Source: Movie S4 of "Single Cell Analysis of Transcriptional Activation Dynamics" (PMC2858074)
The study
The authors use the human osteosarcoma (U2OS) derived line 2-6-3, which carries about 200 copies of an inducible transgene integrated at one place on chromosome 1. They switch the transgene on with tamoxifen and follow activators, regulatory factors and RNA in single living cells.

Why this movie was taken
To follow the activator and the transgene's RNA in the same cell. Red is Cherry-tTA-ER (transiently transfected), a VP16-based activator that binds tetracycline response elements in the transgene; its oestrogen receptor domain makes it tamoxifen-dependent. Green is YFP-MS2 (stably expressed), a coat protein that binds MS2 stem loops in the transgene's RNA; unbound protein also fluoresces. Panels appear to be, left to right, red, green and merge. Tamoxifen (1 µM) was added just after the first time point. Spinning-disk confocal stacks (6 planes, 0.5 µm apart) were taken every 1.5 min for about 40 min at 37°C. No clock or scale bar is visible in the frames checked.

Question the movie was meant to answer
After tamoxifen, where and when do the activator and RNA-reporter signals change, and how do their timings compare?

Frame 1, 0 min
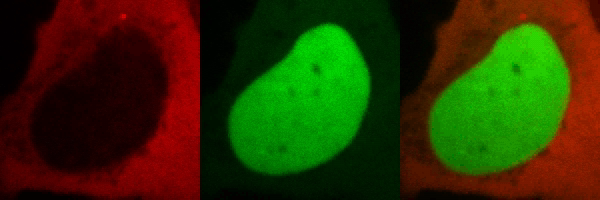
This human osteosarcoma cell holds its transgene array silent because the activator is kept away from it. About 200 gene copies sit at one site on chromosome 1, so bound activator or accumulating RNA should each appear as a single nuclear spot. Cherry-tTA-ER fills the cytoplasm while the nucleus is nearly empty of it. In other work, unliganded oestrogen-receptor domains are held inactive by Hsp90 chaperone complexes, which probably explains this retention. Tamoxifen should release the activator to enter the nucleus and bind the tetracycline response elements, where its VP16 domain recruits the transcription machinery. Nascent transcripts carrying MS2 stem loops should then gather YFP-MS2 at the gene.

YFP-MS2 is already concentrated throughout the nucleus, with little in the cytoplasm, so the RNA detector is in place before induction. Its even spread is mostly a free pool, not RNA. Neither reporter shows a focus within the nucleus, consistent with an inactive array, although weak transcription could hide beneath the free YFP-MS2. The few small dim patches are probably nuclear bodies or dense chromatin that exclude the protein; nothing here identifies one as the array. The Cherry speck just outside the nucleus is cytoplasmic, perhaps an aggregate or vesicle, and cannot be gene-bound activator.

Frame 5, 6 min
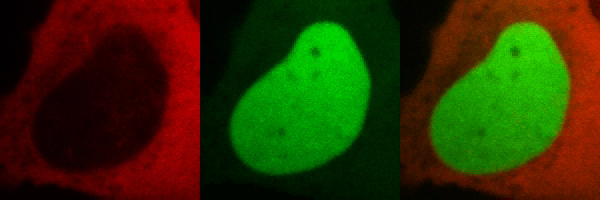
The first activator may just be reaching the transgene array at 6 min. Cherry-tTA-ER shows one faint spot inside the nucleus, a short way in from its edge, that was absent up to 4 min. It barely clears the noise, so this frame alone cannot prove that it is the array, but clustered response elements capturing the first imported molecules would look like this. Away from it the nucleus gains no activator: the nuclear level stays at about a quarter of the cytoplasmic level, within frame-to-frame variation. Tamoxifen must enter the cell, bind the receptor domain and probably loosen its chaperone complex before importins can carry the activator inwards. In other cells, hormone releases such fusions from Hsp90 within a few minutes (PMC2408571), which fits this lag.

YFP-MS2 stays diffuse, with nothing above the noise at that spot, so there is no sign of RNA yet. The small nuclear regions that exclude YFP-MS2 keep roughly the same arrangement, which suggests lasting nuclear structures rather than a response to tamoxifen. The cytoplasmic Cherry speck persists to about 4 min and is then lost from view, perhaps by moving out of focus.

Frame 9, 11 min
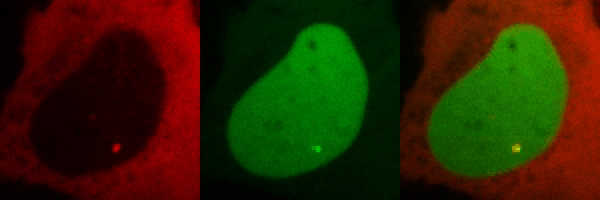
The transgene array has now switched on: activator binds first and RNA follows at the same site. The faint Cherry-tTA-ER spot of 6 min becomes an unmistakable focus near the nuclear edge at about 7 min, so it was probably the first bound activator. YFP-MS2 shows no clear spot there until about 9 min. Both then strengthen, and by 11 min the YFP-MS2 focus is irregular and overlaps the activator. The gap of one or two frames, about 1.5 to 3 min, would cover polymerase recruitment, initiation and elongation into the MS2 repeats, but the bright free YFP-MS2 pool could hide the earliest transcripts and lengthen it.

The rest of the nucleus stays nearly empty of Cherry-tTA-ER, so a small imported amount is probably captured by the clustered response elements before any nucleoplasmic pool builds up. Tamoxifen action and import therefore seem to take most of the delay. YFP-MS2 dims by roughly a third in the nucleus and by about a quarter in the cytoplasm, so bleaching, focus or display scaling is likelier than capture of the nuclear pool by RNA.

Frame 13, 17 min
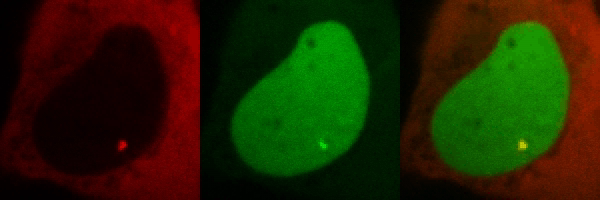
The transgene array keeps loading activator while its RNA signal holds without a clear further rise. The Cherry-tTA-ER focus gains about a third in total signal between 11 and 17 min and becomes slightly broader and less regular, even though the cytoplasmic pool fades. YFP-MS2 changes shape at the same site, from a broken patch to an elongated spot that at 16 min reaches a little beyond the activator, but its total signal peaks near 13 min and then fluctuates. More bound activator is therefore not yet matched by more RNA. Loading of polymerases or elongation may limit output, or released transcripts may balance new ones. Some loosening of the array's chromatin could explain the broader activator focus, but the spot is too small to tell. No separate RNA particles can be seen leaving it.

The nucleoplasm still holds little Cherry-tTA-ER, so binding remains concentrated at the array. The cytoplasmic signal falls without the nucleus filling, which points to bleaching or display scaling rather than bulk import. Nucleoplasmic YFP-MS2 dips at 13 min and rebounds by 16 min, and the cytoplasmic signal follows it, so the earlier dimming was probably largely scaling or focus variation.

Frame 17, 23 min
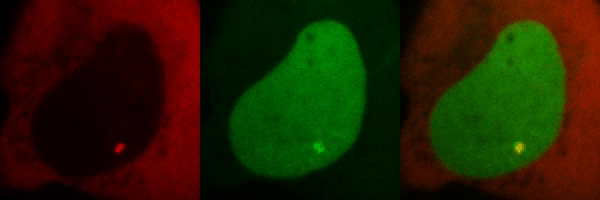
The transgene array remains switched on, and its RNA signal now grows while activator binding levels off. Cherry-tTA-ER stays in one focus of nearly constant total signal, slightly elongated by 23 min. YFP-MS2 is a small spot at 17 to 19 min, then becomes broader and lobed from 20 to 23 min, reaching just past the activator, and its total signal rises by about a quarter although the surrounding pool is dimmer. Nascent and newly released transcripts probably build up around the gene copies faster than they disperse, while the activator stays on its DNA sites. Partial unfolding of the array could also contribute, but the change spans only a few pixels.

The nucleoplasm around the array also becomes about 10% richer in YFP-MS2, relative to the rest of the nucleus, than before activation, without a matching Cherry-tTA-ER rise. This may be the first released RNA spreading from the gene, although no single particle can be picked out.

The nucleus remains nearly empty of Cherry-tTA-ER away from the array. Nucleoplasmic YFP-MS2 brightens at 21 min and dims again by 23 min together with the cytoplasm, which fits scaling or focus variation rather than RNA drawing down the free pool.

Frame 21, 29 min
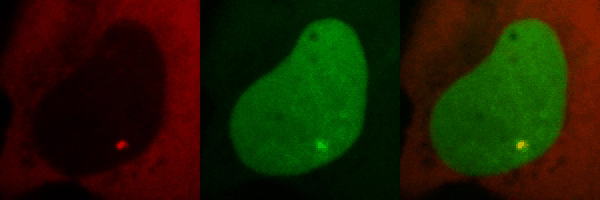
The transgene array stays active, and RNA signal keeps building at and around it without more activator. Cherry-tTA-ER keeps one focus in every frame with no net gain. YFP-MS2 at the same site looks smaller at 24 min and broader and irregular again by 27 to 29 min, but under these changes of shape its total signal climbs by about a fifth from 23 to 29 min. Transcripts are therefore probably accumulating, with uneven synthesis and release or small focus shifts altering the outline.

Away from the array, nucleoplasmic YFP-MS2 becomes mottled, with faint patches between the array and the nearby nuclear edge that are clearest at 27 and 29 min. They sit in a wider zone around the array that is now about 12% richer in YFP-MS2 relative to the rest of the nucleus than before activation, and no similar zone appears elsewhere along the nuclear edge. Released MS2-bearing RNA moving between chromatin domains would produce this. A pale area near this edge was already faintly visible around 6 to 10 min, so part of the pattern probably reflects lasting nuclear structure, and no particle can be traced from the array. The nucleoplasm still holds little Cherry-tTA-ER, with no matching zone around the array.

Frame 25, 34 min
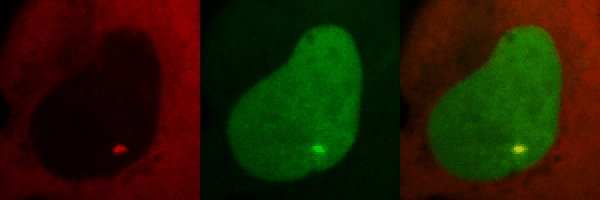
The transgene array steps up its RNA signal again, while activator binding is already near its plateau. YFP-MS2 at the array gains about a fifth in total signal between 29 and 34 min although the nucleoplasmic pool does not brighten, and most of the gain is in place by 31 to 33 min. Cherry-tTA-ER rises only slightly. With binding this steady, the extra RNA probably comes from more polymerases per gene copy or slower release of finished transcripts. By 34 min both foci are elongated along roughly the same direction, so the shape probably follows the gene cluster itself, through modest unfolding or rotation of the array, rather than RNA spreading past it. A steady activator focus need not mean fixed molecules, because activator may exchange on its sites.

The patches between the array and the nuclear edge do not develop into particles, and the distinct ones at 29 to 30 min blur by 31 min. The broader zone of extra YFP-MS2 around the array grows, however, to about 20% above its level before activation relative to the rest of the nucleus. Released RNA dispersing from the gene is the likeliest cause, since Cherry-tTA-ER shows no such zone. The nucleoplasm still holds little activator, so most of it remains cytoplasmic half an hour after tamoxifen.

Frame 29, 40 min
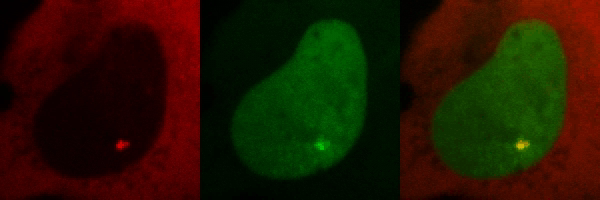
The transgene array is still on at 40 min, with activator and RNA held at one site near a plateau and no sign of shutting down. The Cherry-tTA-ER focus is now elongated and lobed and covers about 1.7 times the area it had when first clear at 7 min. This gradual growth suggests modest loosening of the gene cluster, although rotation or late filling of outlying binding sites could also enlarge it. YFP-MS2 overlaps it with a ragged outline. By 40 min the RNA focus is dimmer, but nucleoplasmic YFP-MS2 dims with it and their ratio holds, so bleaching, focus or scaling is likelier than falling transcription.

The zone around the array stays about 20% richer in YFP-MS2, relative to the rest of the nucleus, than before activation. Bright patches within it at 36 min fade or change by the next frames, as mobile RNA might, but export is not shown. The nucleoplasm still holds little Cherry-tTA-ER.

Overall, activator is faint at 6 min and clear at about 7 min, and RNA is clear at about 9 min. Activator binding nears its plateau by about 17 min, while the RNA signal does so only after about 31 min. Activator arrival therefore probably accounts for most of the delay to first RNA, but not for the slow climb to full output.

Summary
This cell keeps about 200 transgene copies silent by holding their activator, Cherry-tTA-ER, mostly in the cytoplasm. At 0 min, before tamoxifen, the nucleus contains little activator and YFP-MS2 is spread through it without a focus. Tamoxifen should free the receptor domain, probably from chaperones, so that the activator can enter, bind the response elements and recruit polymerase through VP16. Cherry-tTA-ER is just detectable at the array at 6 min and forms an unmistakable focus near the nuclear edge at about 7 min. YFP-MS2 joins it by about 9 min as transcripts carrying MS2 loops accumulate. Activator binding then rises to near its plateau by about 17 min. The RNA focus jumps by 13 min, holds at roughly half its final level until about 20 min, and climbs again to a plateau after about 31 min. The activator focus lengthens and grows to about 1.7 times its first clear area. YFP-MS2 also becomes enriched in the nucleoplasm around the array. Most activator remains cytoplasmic. Nuclear and cytoplasmic YFP-MS2 dim together and unevenly, which fits bleaching, focus or display scaling better than RNA capture. In a companion movie from the same study, a neighbouring nucleus with no visible activator also fades strongly.

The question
Both signals change at the same nuclear site, and the activator comes first. Cherry-tTA-ER is faint at 6 min and clear at about 7 min, and YFP-MS2 is clear at about 9 min, so the onset lag is one or two sampling intervals, about 1.5 to 3 min. The later timings differ more: activator binding is near its plateau by about 17 min, while RNA at the array keeps building for some 15 min longer. The movie answers "where" clearly for this cell and "when" partly. Free YFP-MS2 could hide early RNA, weak activator binding could precede a visible focus, and bleaching and display scaling blur the later levels. Most of the delay to first RNA precedes detectable activator binding, but one cell cannot fix the true lag or its variation.

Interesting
First, the array captures activator although the nucleoplasm stays nearly empty of it through 40 min, at about a quarter of the cytoplasmic level throughout, some of it probably out-of-focus light. Clustered binding sites may trap a small imported fraction, or import may be slow or balanced by export. I am confident of the pattern, not the cause. Measuring nuclear and array intensities across tamoxifen doses, with export blocked, would test this.

Second, the active array enlarges modestly but stays near the nuclear edge. Its gap from the edge widens by about a fifth after 33 min, yet it lies about where it began relative to the rest of the nucleus, so a change in nuclear shape is likelier than inward migration. In other work, activator binding has moved mammalian loci inward over a few hours (PMC12192806), so 40 min may be too short. I am moderately sure, because the array is marked only after binding. A LacI label on the array's lac operators, with a lamina marker, would show its earlier position and size.

Third, a zone of nucleoplasm around the array becomes about 20% richer in YFP-MS2, relative to the rest of the nucleus, than before activation. It grows from about 23 min, has no equal elsewhere along the nuclear edge, and is absent from Cherry-tTA-ER and from YFP-GCN5 or YFP-RNA polymerase II around active arrays in the study's other movies. Released RNA spreading from the gene is therefore likely. In other work, released RNAs diffuse between chromatin domains and take an estimated 6 to 50 min to reach a nuclear pore (PMC5501912). I am fairly confident of the zone and moderately confident of its cause. Single-molecule RNA FISH and a transcription inhibitor would test it.

